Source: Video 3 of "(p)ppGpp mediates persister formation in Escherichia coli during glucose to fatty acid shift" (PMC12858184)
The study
The authors grow E. coli K-12 (wild-type strain NCM3722) in minimal medium with glucose, wash the glucose away, move the cells to a different single carbon source together with an antibiotic, and ask how the new carbon source affects survival.

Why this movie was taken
It is one of five time-lapse movies, each with a different post-shift carbon source (pyruvate, succinate, malate, fumarate or oleic acid). From the file number, this should be the malate one; nothing printed in the frames confirms it. Cells from glucose culture were washed and placed on a 1% M9 agarose pad containing malate and ampicillin (a beta-lactam that blocks cell-wall synthesis), and kept at 37 °C. Single panel, phase contrast, 100× oil objective, no fluorescent marker; bacteria look dark on grey. One image every 5 min for 6 h (73 frames). No clock or scale bar.

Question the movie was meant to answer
What happens to the shape and integrity of individual cells over time on malate with ampicillin, and when do any changes occur?

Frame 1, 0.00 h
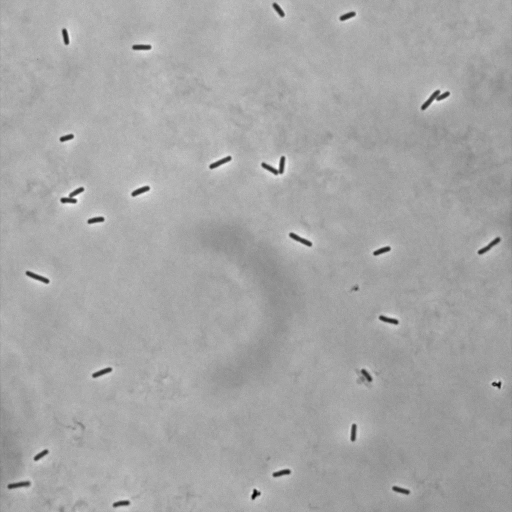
These E. coli are just after the shift from glucose to (presumably) malate, and the envelopes of about 27 rods are still intact. Each rod is evenly phase-dark, meaning its dense cytoplasm is retained, with smooth sides and no bulges. The short rods beside longer ones, a few with a faint waist at mid-cell, fit a population caught at different points of the division cycle while growing on glucose. A pale wisp beside one rod and two small lobed bodies, far darker than any rod, are probably debris or cells that died before filming.

A rod holds its shape because a thin peptidoglycan mesh resists turgor. To elongate or divide, the cell must cut that mesh while penicillin-binding proteins insert and crosslink new strands. Ampicillin acylates these enzymes, so in growing cells cutting and faulty synthesis outrun repair until the membrane bulges and the cell lyses. In other work, killing by beta-lactams rises with growth rate (PMC10333910).

Malate forces a metabolic reversal. Cells must import it (mainly through DctA when aerobic) and run carbon upward through PEP carboxykinase, or malic enzyme plus PEP synthase, to make sugar phosphates, including wall precursors. Glucose-grown cells have little of this capacity; in one study of another glucose-to-malate shift only about 5% of cells resumed growth (PMC4299493), so a lag is likely. The movie asks whether a lag spares them from ampicillin, and for how long. One still frame cannot show whether any cell is growing or already dormant.

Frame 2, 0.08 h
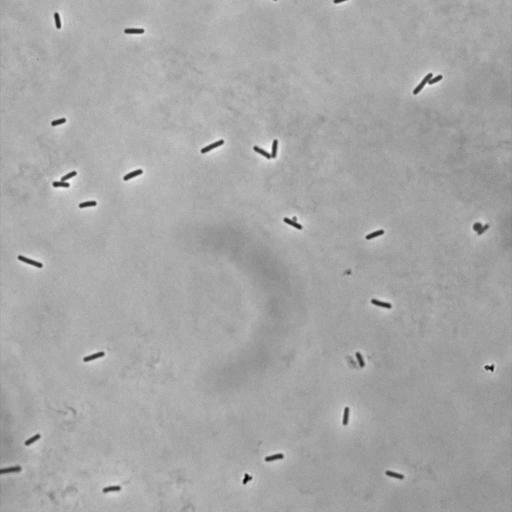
Two cells are already failing at their walls, while most of the population stays intact. Both were among the longer rods, and at least one had a clear mid-cell waist. One now pushes out a small round bulge near mid-cell, and its rod has shortened by about a fifth. The other has gone further: much of its contents sits in a rounded, membrane-like swelling beside a shortened, paler rod remnant, so its cytoplasm is probably being diluted or lost.

The likely weak point is the division site. A cell already building its septum keeps cutting peptidoglycan there, and if ampicillin blocks the synthases (including FtsI/PBP3), turgor can force membrane through the gap. In other work, division is a major contributor to beta-lactam lysis in E. coli (PMC8359209). Wall remodelling committed on glucose could therefore kill cells early.

Most other rods keep their shape and density and are already about 3-6% longer. That is a small step, but it is shared by many cells, so envelope growth has probably not stopped after the shift; slight osmotic swelling could look the same over one interval.

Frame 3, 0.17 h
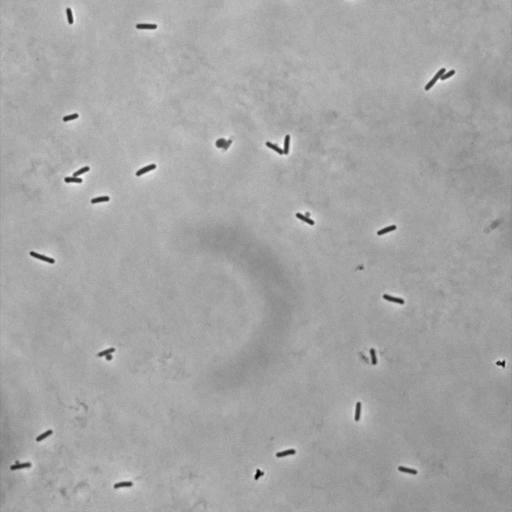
Ampicillin damage is spreading, and one cell has now lysed. The rod whose contents had moved into a large swelling is a pale ghost, so its membrane ruptured and the dense cytoplasm escaped within one five-minute interval. A long rod that was smooth in the last frame has ballooned: most of its contents now fill a sphere with a bent stub of the old rod attached, as if the wall gave way near mid-cell. Two other rods have new bulges along their sides, and a third may be starting one.

The first small bulge barely grew and its rod is still dense, so a bulged cell can hold for a while, probably until the opening in the wall widens or the membrane tears. In other work, bulges form within seconds, swell over minutes and then burst (PMC8372035).

Meanwhile most unbulged rods have continued to lengthen, by roughly 7-11% since 0.00 h. Steady lengthening fits growth better than a one-off osmotic swelling, and it means that these cells are still cutting their walls while ampicillin blocks repair. Septal activity left over from glucose growth still fits the sites near mid-cell, but lateral wall growth now looks like a second source of weak points. Some of the longest rods remain intact, so length alone does not decide the moment of failure.

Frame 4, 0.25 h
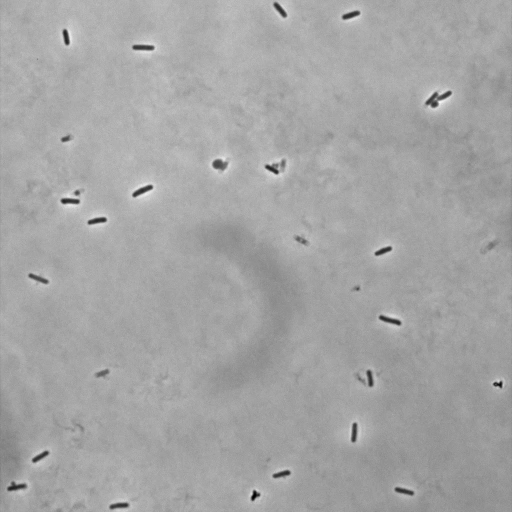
Lysis has accelerated: about five cells lost dense cytoplasm in this interval. Two were already bulged, and both are now pale ghosts, so their membranes tore after a short hold. Three others, including short rods, were still dense rods without a clear bulge five minutes ago and are now pale or patchy remnants. Any bulge they made must have formed and burst between frames, or they failed without one.

Two long rods have shortened. One has pushed out a round bulge, while the other is slightly paler, perhaps from leakage and lost turgor. The ballooned cell keeps its contents, and another bulged rod still holds.

The survivors are growing. More than half the cells stay dense and straight, and nearly all of these that can be measured are 10-16% longer than at 0.00 h, with some gains since 0.17 h. That steady pace corresponds to a length doubling time of roughly 80 minutes, slower than E. coli on glucose (about 0.9 per hour in other work, PMC8738977) but far from arrest. Only one short, straight rod has not lengthened at all. Cells that elongate must cut their lateral wall, so short rods without a committed septum can fail too. The movie cannot say whether malate or carried-over glucose reserves feed this growth.

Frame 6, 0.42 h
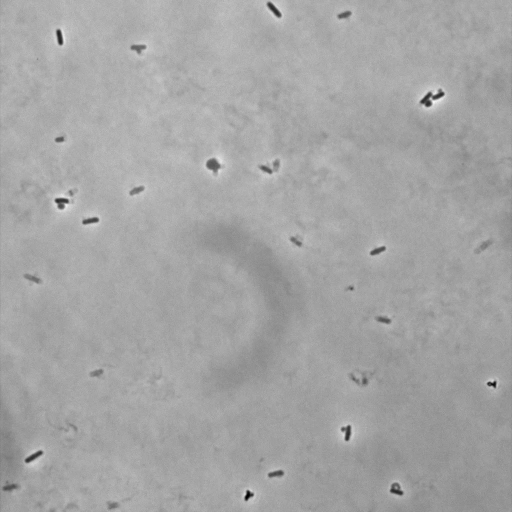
Ampicillin killing has become the main fate. About nine dense rods lysed in these ten minutes, most within the first five. The lysed rods turn pale and many shorten by a quarter or more: an intact wall is stretched by turgor, so it recoils when the membrane tears and pressure drops. The rod that had looked slightly pale is now a ghost, supporting the earlier guess that it was leaking. Of the six unbulged rods left, only three are fully dense; the other three have shortened and greyed, so they have probably lost turgor already.

Bulges hold for varying times. One rod bulged and emptied within ten minutes, while the paired rod keeps its bulge and density, and its neighbour now bulges too. Two other dense rods also have new bulges, and another cell's bulge has become a hollow-looking vesicle, probably diluted cytoplasm or separated membrane.

Growth and lysis go together here. Most of the rods that failed had been lengthening up to their last intact frame, and two of the three fully dense rods have gained length again since 0.25 h. The third is the short rod that never lengthened. Malate, residual precursors from glucose, or both must be supporting wall and membrane growth, which gives ampicillin its target. None of the longest rods remains unbulged, though some of the shortest have also lysed.

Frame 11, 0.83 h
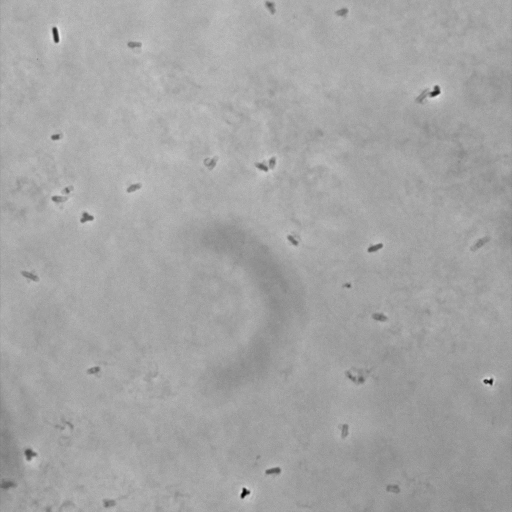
Ampicillin has now killed nearly the whole population, and lysis is slowing as few intact cells remain. Most of the loss came in the first five minutes: three bulged cells became ghosts, while three unbulged rods shortened and paled, two of them collapsing into lobed remnants. Two of these three were the fully dense rods that had still been lengthening. All three kept a middling density afterwards, so they probably lost turgor and part of their cytoplasm, with resealed membrane perhaps trapping the rest.

Later failures were few. The ballooned cell emptied between 0.50 and 0.58 h, after its membrane had contained turgor for about 20 minutes. One of the paired cells lysed between 0.67 and 0.75 h; its bulged neighbour remains dense.

Only one unbulged rod is still fully dense, and it is the one that has not lengthened since 0.00 h. An early growth arrest, with little wall cutting, could explain its survival, but density shows an intact envelope, not viability. Two other straight rods are greyer and have faded slowly through the interval, which fits gradual leakage. The early burst and thin tail suggest tolerance is rare here, though this few cells cannot establish a persister fraction.

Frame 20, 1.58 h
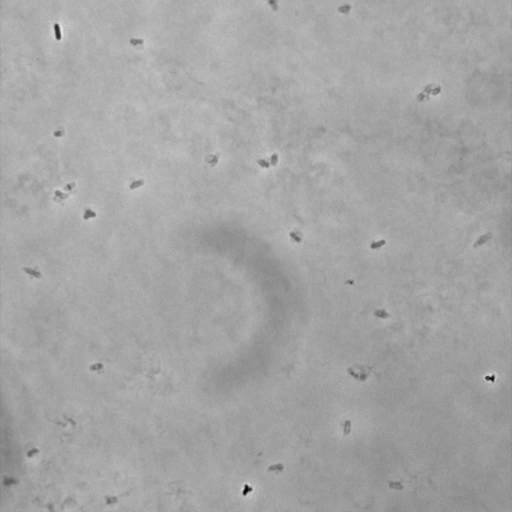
Ampicillin killing has dropped to a trickle, mainly because few intact cells remain. The bulged cell of the pair lysed between 0.92 and 1.00 h, so even a membrane that had held turgor for about half an hour finally failed. One of the two greyer straight rods lost much of its remaining density in the same five minutes, supporting the guess that it had been leaking; the other keeps fading slowly. A three-lobed remnant then lost its largest swelling between 1.00 and 1.17 h and shrank to a short, pale stub, probably a late rupture of resealed membrane.

Only one cell still holds fully dense cytoplasm: the straight rod. Every cell that bulged in view has now lysed, so bulging bought minutes rather than survival. The straight rod has not lengthened in over 1.5 h, consistent with arrested growth and little wall cutting for ampicillin to exploit, but one cell cannot show that malate caused this. Existing ghosts mostly become patchier, probably as residual contents and membranes break up.

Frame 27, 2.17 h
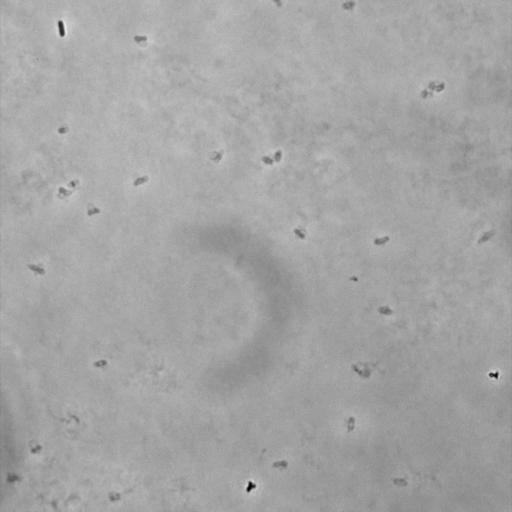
Ampicillin's damage is now confined to cells that had already failed, and no fully dense cell lysed in this interval. Two remnants gave way between 1.75 and 1.83 h. In a three-lobed remnant one lobe emptied, leaving a pale outline, while the rest stayed moderately dense and then changed little. In the same five minutes the remaining greyer straight rod, which had been fading slowly, lost about a sixth of its contrast at once and turned patchy, so it was not a true survivor.

These late ruptures support the idea that resealed membrane traps leftover cytoplasm and can tear more than an hour after the first collapse. The lobes may be separately sealed, or gelled cytoplasm may hold the rest in place.

The straight rod is now the only dense cell. It keeps its length and smooth sides after more than two hours, still consistent with arrested growth and little wall cutting, though density alone cannot show that it is alive.

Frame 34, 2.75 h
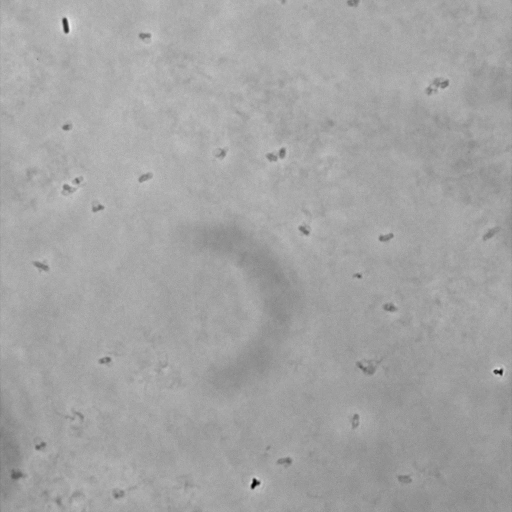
The system has reached a plateau: no cell lysed, bulged or visibly grew in these 35 minutes. The straight rod remains dense, so its membrane still holds in the cytoplasm. It keeps its length and smooth sides, which extends its apparent arrest to 2.75 h.

That stability is informative. The rods that lengthened after the shift all failed, so growth and susceptibility were linked in this field. If this rod had left its arrest and begun elongating on malate, ampicillin should have turned the new wall cutting into a bulge, provided the drug is still active and the cell is susceptible. It is therefore probably still dormant, or already dead with its envelope intact; regrowth after drug removal would be needed to tell these apart.

The ghosts and partly emptied remnants barely change, including the three-lobed one. What they retain is probably wall, membrane and aggregated cytoplasm that breaks down only slowly.

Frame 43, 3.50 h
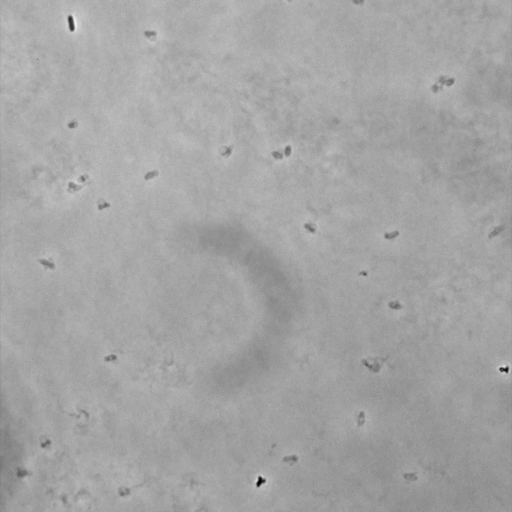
The plateau holds for another 45 minutes: no cell lysed, bulged or visibly grew. The whole field moves together, so the small shifts in position are drift rather than cell movement.

The straight rod has now kept its length and smooth sides for 3.5 h on what is presumably malate, although its neighbours have lysed and could have released some usable nutrients. It looks slightly paler than at the start, by roughly a tenth in contrast, which could mean a slow loss of cytoplasmic mass, although a small change in illumination across the field could contribute. Its arrest may be deep, it may still lack the PEP and sugar phosphates it needs to grow, or it may be dead with an intact envelope. A cell that was growing slowly throughout would probably have lengthened detectably by now, or failed at its wall if ampicillin is still active.

Ghosts and partly emptied remnants keep their outlines with only slight changes in texture, so whatever wall and aggregated cytoplasm remains is breaking down very slowly. The killing phase therefore seems to be over, through lack of susceptible cells rather than recovery.

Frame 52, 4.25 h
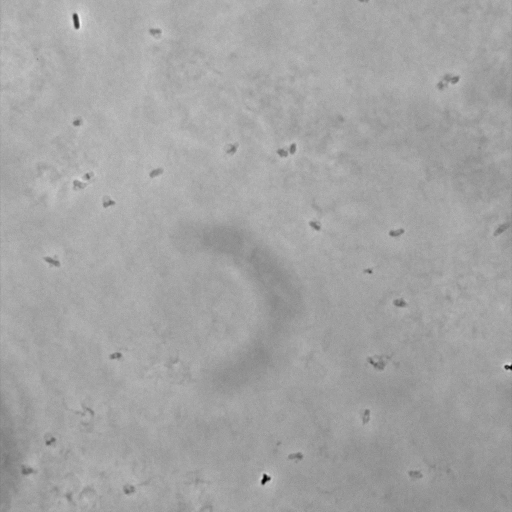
The system stays on its plateau: no cell visibly lysed, bulged or grew in these 45 minutes. The straight rod keeps the same length and smooth sides, so its arrest now spans 4.25 h. This absence of elongation means something even if ampicillin has lost some activity on the warm pad, because a susceptible cell resuming growth should then have lengthened instead of bulging.

In other work, shifts from glucose to gluconeogenic carbon leave E. coli with multi-hour lags as metabolite pools collapse (PMC8738977), and the population can split into growing cells and dormant, drug-tolerant ones (PMC4299493). This rod could be such a cell. The proportions here are striking, though: nearly every neighbour lengthened from the first minutes and died, so the non-growing state was the rare one in this field.

The rod has paled only very slightly, and the ghosts persist with at most slight fading, consistent with slow decay of leftover wall and aggregated cytoplasm.

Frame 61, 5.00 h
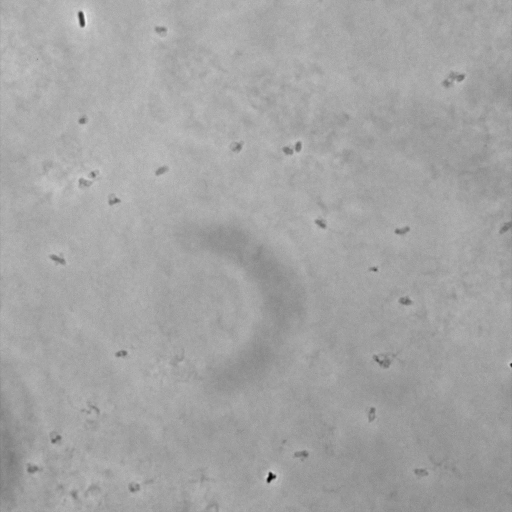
No cell lysed, bulged or visibly grew in these 45 minutes, so the plateau reaches 5.00 h. The straight rod remains smooth-sided, without clear lengthening and with at most a few percent of shortening since the start.

That near-constant length adds something. Many cells that lysed earlier recoiled by a quarter or more as their stretched walls lost turgor. This rod shows no such recoil, so it has probably kept some turgor behind a sealed membrane. That leans modestly toward a dormant or starved cell rather than one that died and leaked, but a cell that was already dead and relaxed when filming began would look the same, and its slow paling, now a little over a tenth in contrast, would also fit gradual loss of contents. Only regrowth without ampicillin could show that it is a persister.

The ghosts hold their outlines, suggesting that their remaining wall and aggregated cytoplasm break down slowly.

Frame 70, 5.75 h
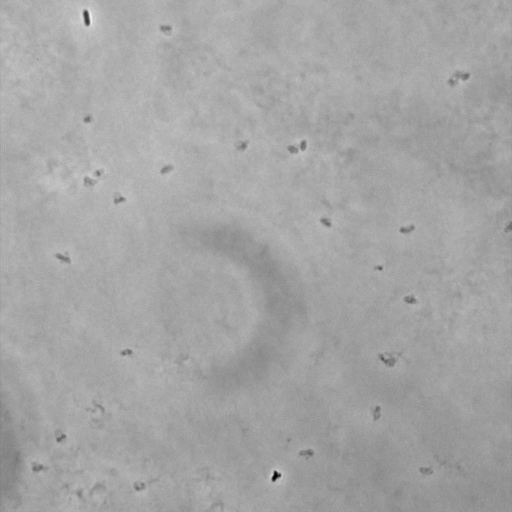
The system stays on its plateau to 5.75 h: no cell visibly lysed, bulged or grew. The one straight rod is still smooth-sided and of nearly the same length, so almost six hours on presumed malate has brought no detectable elongation. It remains far denser than any ghost but has paled slowly, by about a sixth in contrast since 0.00 h. No step marks a rupture, so any loss of contents has been gradual.

The whole time course therefore has an early burst of lysis, mostly within the first half hour, a thin tail to about 1.8 h, and then about four hours without clear lysis. Most cells kept elongating, and so probably kept cutting their walls, after glucose removal, while the rod either stopped early or was already inactive. Without regrowth after drug removal, it is only a candidate persister; without a drug-free control, transfer stress may have contributed to the early losses.

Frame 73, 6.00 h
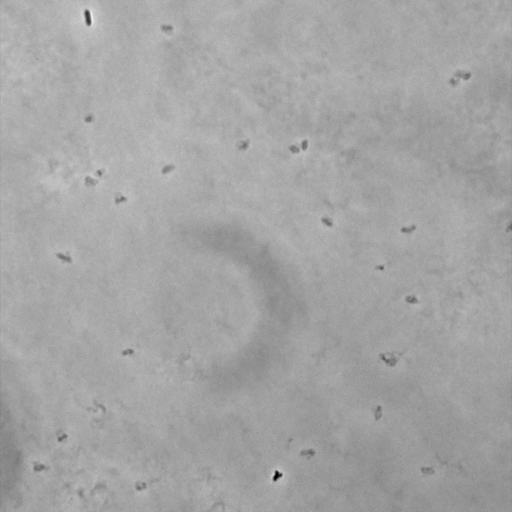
The system ends as it has been for about four hours: no cell lysed, bulged or visibly grew in these last 15 minutes. The straight rod is smooth-sided, unchanged in length and still much denser than the ghosts, none of which regained density. The rod therefore completes 6 h without detectable elongation, either arrested or dead inside an intact envelope.

For the movie's question, most cells lost shape and integrity within about 30 minutes, by bulging or by abrupt paling and shortening, and only a few failed later. Most had lengthened steadily before they failed, many by 10% or more, so the shift slowed growth but did not stop wall turnover in most cells. In other work, beta-lactams also drive a futile cycle in which new, uncrosslinked peptidoglycan is made and degraded (PMC8359209); residual precursors from glucose growth, or malate itself, could have fed that here. Whether malate made the killing faster or slower needs comparison with the other carbon sources.

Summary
Growing E. coli must cut and rebuild peptidoglycan to elongate and divide. Ampicillin blocks the rebuilding, so turgor pushes membrane through the weakened wall and the cell lyses. The field began with about 27 intact rods. They did not stop growing after the shift: nearly all the rods still dense and straight at 0.25 h had lengthened by about 10-16%, a doubling time of roughly 80 minutes, and most rods kept lengthening until they failed. Bulges appeared by 0.08 h and the first ghost by 0.17 h. Most cells lysed by about 0.5 h, some through bulges and others by abrupt paling and shortening. A thin tail followed: the last bulged cell burst by 1.00 h, and remnants that had probably resealed gave way up to about 1.8 h. A plateau then ran to 6.00 h.

Only one dense rod remained. It neither lengthened nor bulged, but it paled slowly, by about a sixth in contrast. Two very dark lobed bodies were there from the first frame with the same outlines, so they are probably debris or cells that died before filming.

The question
The movie answers the shape and timing question clearly for this field. Rods are intact at 0.00 h. By 0.25 h most are longer, while others have bulged, ballooned or become ghosts. Almost all are collapsed remnants by 0.83 h, and little changes after 1.83 h. Presumed malate therefore did not protect most cells from ampicillin.

The movie only partly addresses persistence. The remaining rod could be dormant, or dead with an intact envelope, and one cell gives no reliable survival fraction. It also cannot show what feeds the early growth, malate or reserves carried over from glucose, and there is no drug-free control.

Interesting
First, the remaining rod was the only measured straight rod still dense at 0.25 h that had not lengthened. Early arrest may have spared it. Confidence is high in the difference and low in the cause, since it is one cell and may already have been dead; one long rod also gained only about 3% in ten minutes and still lysed. Washing ampicillin out and watching for regrowth would test this.

Second, the study's succinate movie shows rods that barely lengthened for the first 20-25 minutes, stayed intact to about 1.5 h, and lysed mostly later, after elongating. Cells there presumably went through the same wash, so generic transfer stress is a weak explanation for the fast loss on presumed malate; how soon growth resumes fits better. Confidence is moderate, because each carbon source is one field. Drug-free length tracking on each carbon source would test it.

Third, roughly the six longest rods at 0.00 h were all damaged by 0.25 h. Committed septation may speed failure, although several shorter rods also failed early. Confidence is moderate; relating lysis time to length and an FtsZ reporter in many cells would test it.

